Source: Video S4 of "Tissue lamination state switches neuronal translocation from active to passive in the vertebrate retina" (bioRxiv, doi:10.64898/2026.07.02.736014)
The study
The authors film retinal bipolar cells in living zebrafish embryos at different stages of retinal layering, perturb the cells or the surrounding tissue, and compare how the cell bodies move after birth.

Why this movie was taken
It belongs to the test of whether the photoreceptor layer influences late-born bipolar cells. Tg(ath5:gap-RFP) embryos were injected at the one-cell stage with CRISPR-Cas9 against prdm1b, a transcription factor involved in photoreceptor specification, to interrupt this layer; the area filmed is described as photoreceptor-depleted. Cyan: vsx1:GFP-CAAX, a membrane label expressed mosaically in bipolar cells. Magenta: ath5:gap-RFP, labelling remaining retinal neurons including photoreceptors. Yellow dots mark tracked cells. Single panel; the apical side appears to be at the top, as in the paper's plots. Light sheet microscopy, a stack every 5 min; printed clock in hours:minutes, 00:00 to 02:35. The matching figure gives a 56 hpf retina and a 10 µm scale bar.

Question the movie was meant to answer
Where does a late-born bipolar cell divide, and how do its daughters move, in a region lacking photoreceptors?

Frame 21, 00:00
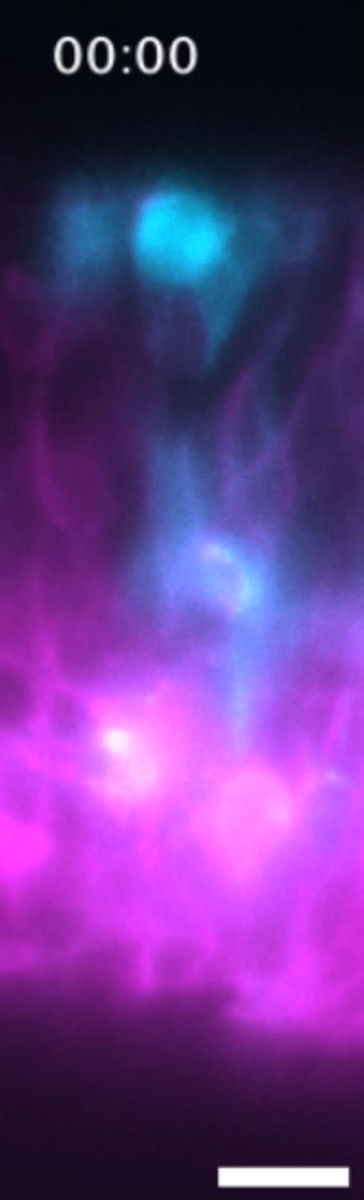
The zebrafish retina builds its layers as newborn neurons move from their birthplace to their final depth. Bipolar cells, the interneurons linking photoreceptors to ganglion cells, arise partly from committed vsx1-expressing precursors. In other studies these divide either at the apical surface or deeper within the forming inner nuclear layer. Late-born bipolar cells normally share the apical zone with a maturing photoreceptor layer, which could crowd them, block their access to the surface or shape their daughters' movement. Disrupting prdm1b tests this by removing much of that layer.

Here a vsx1-positive cell sits at the apical edge, its soma rounded to about 7 µm, with a fainter vsx1-labelled wedge tapering basally beside it, possibly its own process or a neighbour's. Rounding at this surface fits a precursor in or approaching mitosis. Two brighter lobes show, but no clear cleavage boundary, so I would not yet call it divided. A second, much fainter vsx1 profile lies at the same surface on its other side, so it may not be the only vsx1 cell there. Deeper, about 31 µm below the surface, a dimmer vsx1 cell with a basal process is also outlined by ath5:gap-RFP. That reporter marks cells in all three maturing layers (PMC5249142), so the deep cell's fate stays open. ath5:gap-RFP is concentrated basally, probably in ganglion and amacrine cells and their neurites, while only thin, weak profiles reach the apical zone. No continuous labelled photoreceptor row flanks the rounded cell, consistent with local depletion.

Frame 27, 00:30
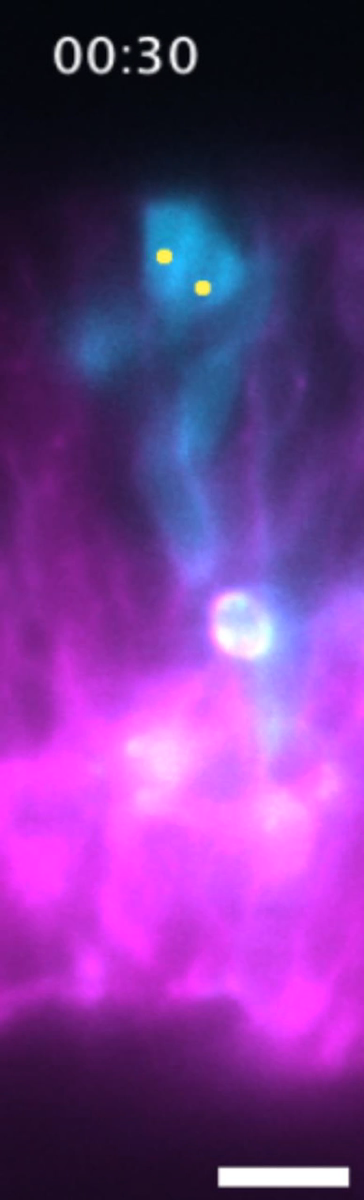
The rounded vsx1 cell was indeed a precursor in mitosis, and it divides at the apical surface. By 00:05 a cleavage furrow separates two daughters lying side by side, so the division axis runs parallel to that surface. A region depleted of photoreceptors therefore still supports apical division.

By 00:10 the daughters are pressed together and lengthening, and at 00:15 a brighter vsx1 membrane line marks their contact. They lose mitotic rounding within about 10 minutes, probably as cortical tension falls and apicobasal shape returns. Their centres have shifted only about 1.5 and 3.5 µm basally, part of which may be tissue drift, so neither has clearly left the apical zone. The basal wedge is dimmer than the daughter it touches, with a sharp step between them, and by 00:15 a dim band beside that daughter continues it up to the surface. It is therefore more likely a separate vsx1 neighbour than an inherited process.

On the other side, the faint apical vsx1 profile almost fades, then brightens again as a rounded soma about 10 µm deep by 00:25. A very faint trail links the two, so this is probably a second vsx1 cell leaving the apical surface while passing through focus.

The deep cell becomes a compact sphere 4 to 5 µm across, its rim bright for both vsx1 and ath5, and sinks about 4 µm, more than the tissue around it. Rounding, cell death or a focus change could explain its shape; no division is visible.

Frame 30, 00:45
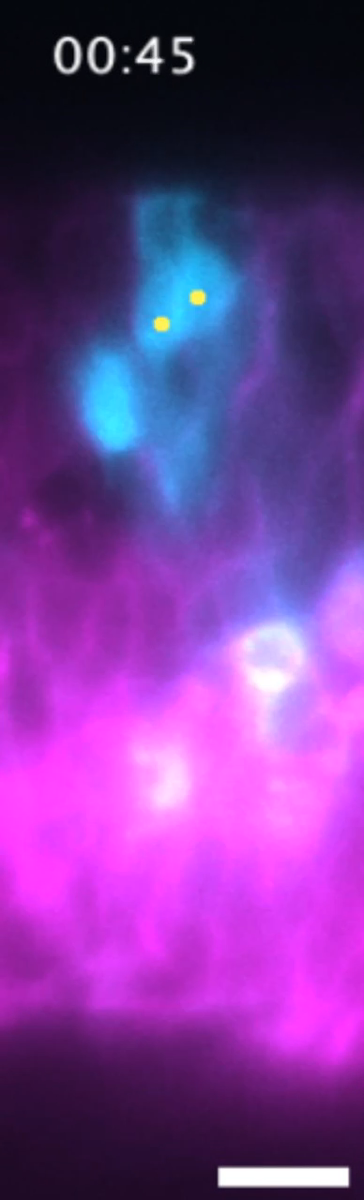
Both daughters are now leaving the apical zone, apparently while staying attached to the surface. By 00:45 their tracked centres lie roughly 7.5 and 9.5 µm below it, against about 4.5 and 7 µm at 00:30, while the apical border holds still. A dimmer vsx1 column still reaches the surface above the somata, as expected if the cell bodies slide basally within retained apical processes. The move is uneven: one daughter advances while its sister lingers apically until 00:40, then both lie deep by 00:45. Identity across that step is uncertain because they touch. If each keeps its side, the lingering cell dropped about 5 µm in five minutes and passed its sister. Photoreceptor depletion has therefore not blocked early basal movement, though these frames cannot separate active translocation from displacement by neighbours.

The vsx1 neighbour on one side brightens into an elongated soma and descends about 4 µm to roughly 16 µm. The brightening is probably movement into focus, since 15 minutes is short for new GFP expression, but the descent shows that the daughters are not the only vsx1 cells moving inward. Beneath the daughters, a dimmer vsx1 outline resolves around a dark, nucleus-like centre, probably a third, separate cell. The deeper double-labelled sphere stays round and has not divided, leaving its state unresolved.

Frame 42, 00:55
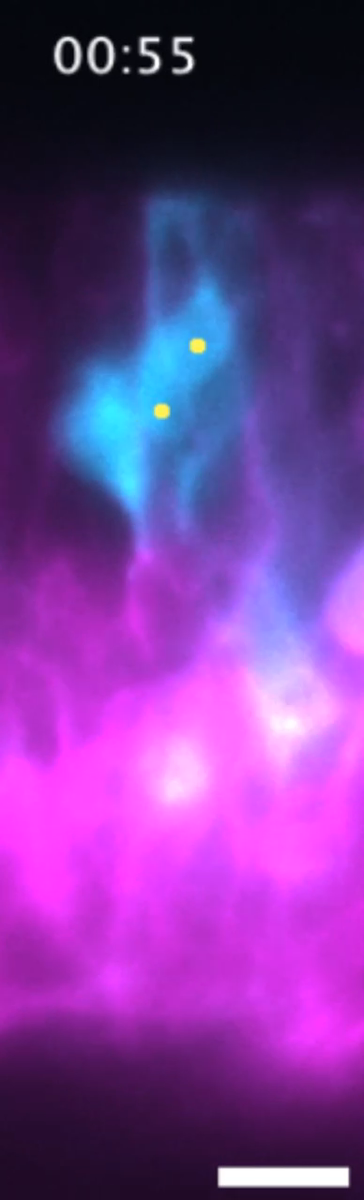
Both daughters keep moving basally while apparently still tethered to the apical surface, and the leading one is now pulling ahead. From 00:45 to 00:55 its tracked centre deepens from about 9.5 to 16.5 µm, with most of that in the last five minutes, while its sister advances steadily from about 7.5 to 11.5 µm. The apical edge and a bright landmark in the deep ath5 layer barely shift, so tissue drift cannot explain this.

As the somata descend, the broad vsx1 column above them thins into two fine membrane strands around a dark gap about 4 µm wide. The authors' arrow at 00:50 points to this structure. One strand runs into the pointed apical end of the sister, and the other continues past her toward the leader. That is what two processes, one per daughter, would look like, although a membrane label would also draw the two walls of a single wide process. Such tethers could preserve polarity during translocation, but the force moving the cell bodies remains unknown, and passive displacement is still possible.

The bright vsx1 neighbour now tapers into a basal process. The deeper double-labelled cell loses its crisp round rim without visibly dividing, so its earlier rounding remains unexplained.

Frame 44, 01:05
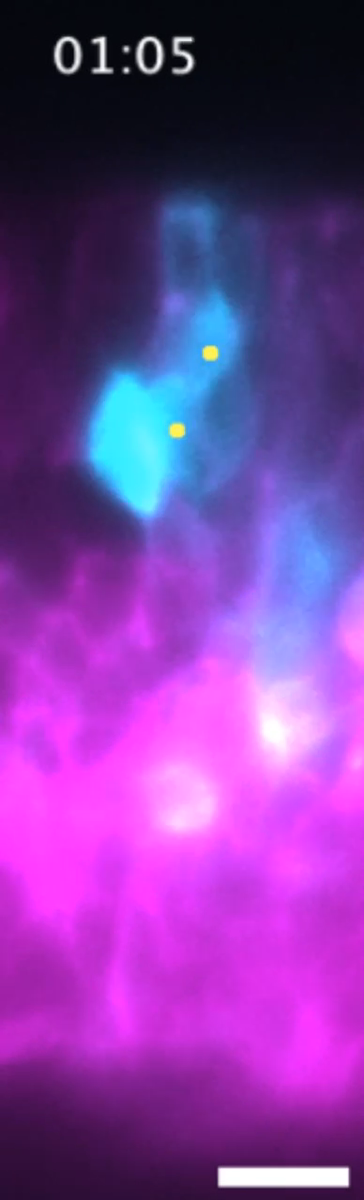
Both daughters have nearly stopped moving basally, at least for now. The leading daughter deepens only from about 16.5 to 18 µm below the apical surface, and its sister from 11.5 to 12 µm. Almost all of this comes by 01:00, while the deep ath5 layer is nearly still. In the next five minutes that layer shifts basally by a little over 1 µm, yet neither daughter gains depth, so they hold position rather than being carried with it. A stop-and-go advance is one reading, and arrival at a temporary depth is another; ten minutes cannot decide between them.

Fine vsx1 strands still reach the apical surface above the tapered sister, so at least one apical tether probably persists during the pause. The faint basal strand beneath the leading daughter fades, but it seems to belong to the dim vsx1 cell lying below, so it says little about the leader's own process.

The bright vsx1 neighbour becomes brighter and spindle-shaped, probably by moving further into focus, and now overlaps the leading daughter, making its outline and tracked centre less certain. The deeper cell's round rim reappears at 01:00 and blurs again, which favours focus changes over mitosis.

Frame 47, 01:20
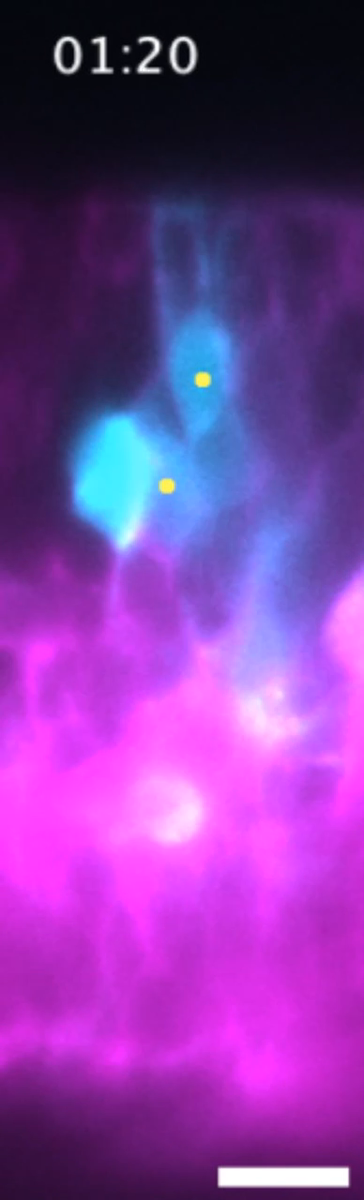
Basal movement resumes, so the earlier pause was not final arrival, and stop-and-go translocation now fits better. From 01:10 to 01:20 the leading daughter deepens from about 18.5 to 22.5 µm below the apical surface, while its sister, after a slight apical shift, moves from 11.5 to 14 µm. The apical border holds still, and ath5 profiles around the daughters barely move. The deep ath5 layer descends only about 1 µm, so drift explains at most part of either gain.

The bright vsx1 neighbour also descends, by about 3 µm, and the gap between the daughters widens by less than 1 µm. Three vsx1 cells thus advance almost in step while the tissue around them stays put. Each could be translocating on its own at a similar pace, or the group could be displaced together locally.

The sister becomes a clear spindle with a tapered basal end, and fine vsx1 strands still run from above it to the surface. A fainter strand passes between sister and neighbour toward the leading daughter, possibly its own apical process, though overlap with the neighbour leaves both this and the leader's exact centre uncertain.

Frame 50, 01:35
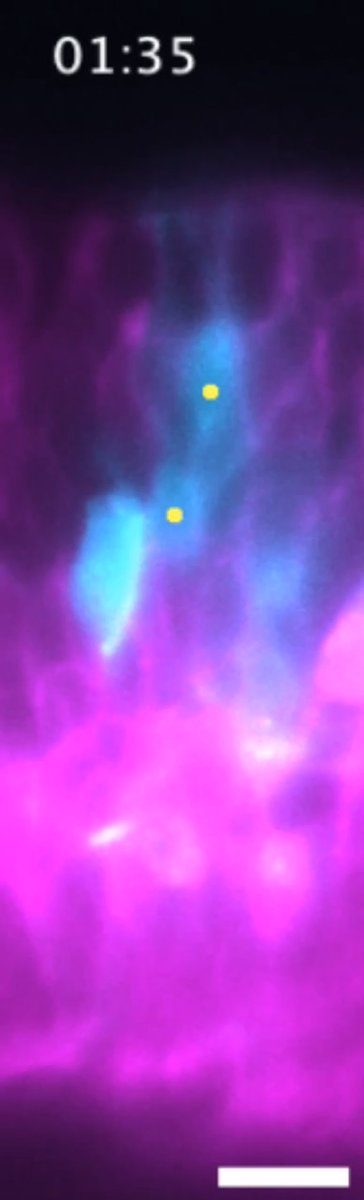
Both daughters have again almost stopped making headway through the tissue, while the brighter vsx1 neighbour slides past them. The sister goes from about 14 to 12.5 µm below the surface by 01:30, then back to 15 µm. Deep ath5 profiles also drop by about 1.5 µm in that last step, and apical ones by about half a micrometre, so part of her rebound is drift and part may be her own. The leader gains about 2 µm overall, of which drift explains roughly half, and its centre was hard to place beside the neighbour until they separated.

The neighbour descends about 7 µm, well beyond drift. It narrows into a spindle by 01:30, its basal end advancing while its apical end barely moves; then the whole soma drops below the leader. Squeezing through a tight space would fit, whether pulled or pushed. Since it overtakes the leader without carrying it along, collective displacement now looks less likely for the neighbour, though not excluded for the daughters. Faint vsx1 strands still run apically above the sister, so a tether probably persists.

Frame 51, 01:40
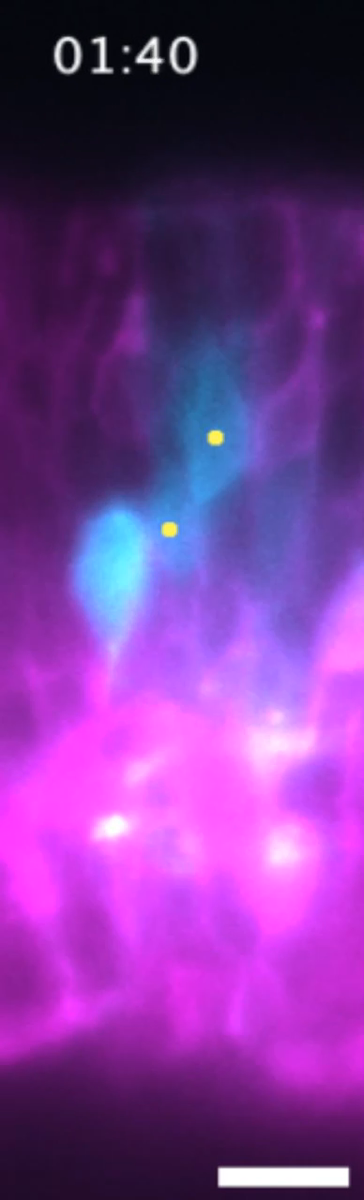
The sister now makes a real basal step of her own, which supports stop-and-go translocation. Her tracked centre deepens by about 3.5 µm, to roughly 18.5 µm below the apical surface, while the leader gains only about 1 µm. The apical border and nearby ath5 profiles hold still and the deep ath5 layer shifts slightly apically, so basal drift cannot carry her. The gap between the daughters narrows to about 8 µm, so they advance at different times, as expected if each is moved separately.

The vsx1 neighbour stops descending and relaxes from a spindle into a teardrop with a thin basal process. Release from a tight space would explain this, though nothing here reports the force.

The strands above the sister are now barely visible. Her soma and the deeper vsx1 cell also dim, and the basal ath5 layer changes texture, so a focus change is more likely than detachment, though process retraction remains possible. The same change adds some uncertainty to the exact size of her step. Thin ath5-labelled outlines of cells now stand out in the apical zone on both sides of her, so the region is depleted of labelled cells but not empty of them.

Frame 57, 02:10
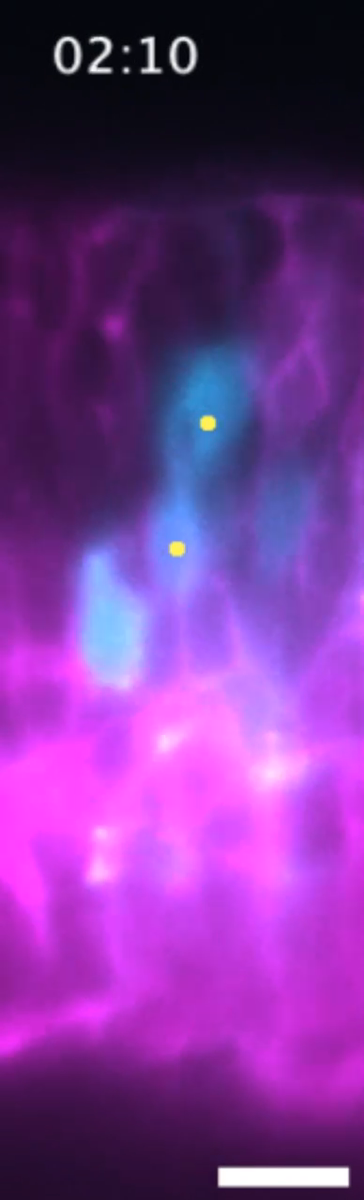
Both daughters have largely stopped moving inward, and this pause lasts longer than the earlier ones. The leader gains about 2 µm by 01:45, then stays roughly 27 to 28 µm below the apical surface. Her sister keeps the depth from her 01:40 step but wavers between about 17 and 20 µm with no net basal gain. Some of this is shared wobble, since both dip together at 01:45 and 02:00, so small jostling or drift fits better than directed migration. The daughters may be nearing their settling depth, though a longer pause remains possible.

The leader now tapers apically into a vsx1 strand beside her sister, probably her own process. The sister becomes more compact, and no strand is clearly visible above her; retraction or defocus could explain that.

The vsx1 neighbour's centre moves about 3 µm deeper. Once its basal end meets the ath5-rich layer at about 01:50, that end holds while the apical end catches up, suggesting a boundary it does not readily cross.

In the apical zone, ath5-labelled cell outlines flanking the daughters grow clearer. This reporter marks photoreceptors as well as ganglion cells (PMC9208757), so some residual photoreceptors may remain, although a shift in the plane could also bring such cells into view.

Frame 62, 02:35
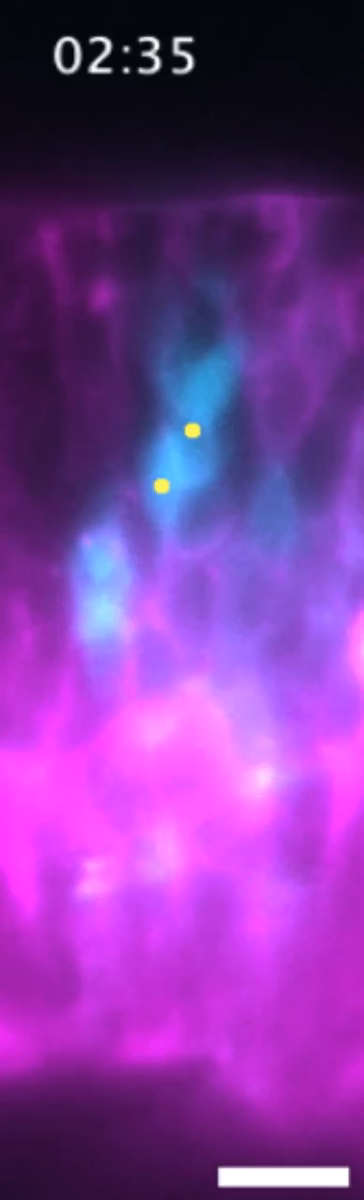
The leader now moves back toward the apical surface, so the earlier pause was not final settling and its movement can reverse. Its tracked depth hovers near 26 to 27 µm until 02:25, then falls to about 22 µm, with roughly 3 µm of that in the last five minutes. The apical border holds and the ath5 profiles shift by only about 0.3 µm in that step, so whole-tissue drift cannot explain it. The sister stays near 17 to 18 µm, bringing the daughters almost into contact, though blurred outlines make both centres uncertain. The vsx1 neighbour's bright soma also shifts apically by about 2 to 3 µm, leaving a dim basal tail, so local crowding or a focus change could contribute alongside active retraction.

Above the sister, vsx1 signal lengthens apically from 02:15, which favours earlier defocus over process loss; full surface attachment is not visible.

At the surface just above it, a cell lacking both labels shows as a dark profile, round and about 5 µm across at 02:25. By 02:30 it is wider along the surface, and by 02:35 it is no longer a single round shape. That sequence would fit a second precursor dividing apically, but with no label inside it this is a guess. Apical division, inward movement and partial return therefore occur in this photoreceptor-depleted region, but one pair cannot exclude a quantitative photoreceptor effect.

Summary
Bipolar cells, the retina's interneurons, arise from vsx1-positive precursors, and their somata must travel from the birthplace to the forming inner nuclear layer. Here a precursor rounded at the apical surface (00:00) and divided there by 00:05, parallel to that surface. Both daughters lost mitotic rounding within about 10 minutes and moved basally, reaching about 7.5 and 9.5 µm by 00:45. Two fine vsx1 strands then ran to the surface, one from the sister's apical end and one passing her toward the leader, so both somata may have slid within retained apical processes.

Their advance was stop-and-go, partly in step and partly not. The leader moved fastest at 00:50–00:55, both paused around 01:05, and by 01:20 they lay at about 14 and 22.5 µm. The sister stepped to about 18.5 µm at 01:40. The leader reached 27–28 µm, then returned to about 22 µm by 02:35 while the sister stayed near 18 µm. Tissue drift, mostly under 1.5 µm per step, explains some small shifts but not the main ones. A bright vsx1 neighbour, probably also first seen at the apical surface, descended past them to about 33 µm. The driving force remains unknown; active translocation and displacement by neighbours are both possible.

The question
The movie answers it clearly for one division and partly for the general case. The precursor divided at the apical surface (00:00–00:05). Both daughters then moved basally (00:45, 01:20, 01:40), and the leader partly returned apically while the sister held her depth (02:35). Local photoreceptor depletion therefore did not prevent apical division, inward movement or reversal. The paper's control movie of an apically born pair (Video S1, part A) follows the same course: both daughters reach about 30–35 µm by 01:45 and return to about 20–23 µm by 03:00. The depleted pair was shallower, but one pair each, of possibly different age, cannot show an effect on speed or depth. Depletion is also incomplete or local, since ath5-labelled outlines stand in the apical zone, most clearly after 01:35. Loss of prdm1b may act on bipolar cells directly: in mouse, its relative Prdm1 suppresses bipolar identity (PMC5568747). Daughter identities are uncertain around 00:45, late outlines are blurred, and final positions lie beyond the movie.

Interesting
1. The sisters often move at different times, and only the leader clearly returns, whereas both control daughters do. Unequal processes, local space or simply the movie's end could explain this. I am fairly sure of the asynchrony, less of the reversal's size. Sparse dual-colour membrane and nuclear labelling, followed to final lamination, would test it.

2. The vsx1 neighbour narrows to a spindle, overtakes the leader by 01:35, then relaxes to a teardrop by 01:40. From about 01:50 its basal end holds at the ath5-rich layer while its apical end catches up. This suggests squeezing through a tight space and then meeting a boundary, perhaps amacrine cells or the forming inner plexiform layer. The shape changes are clear, the causes guesses from one cell. Mosaic actomyosin or microtubule inhibition, and amacrine depletion, could test them.

3. An unlabelled cell appears to round up at the apical surface (02:25), widen along it (02:30) and lose its single outline (02:35), as if dividing there too. Confidence is low, because it shows only as a dark shape. A ubiquitous nuclear label in depleted patches would show whether apical mitoses are common there.

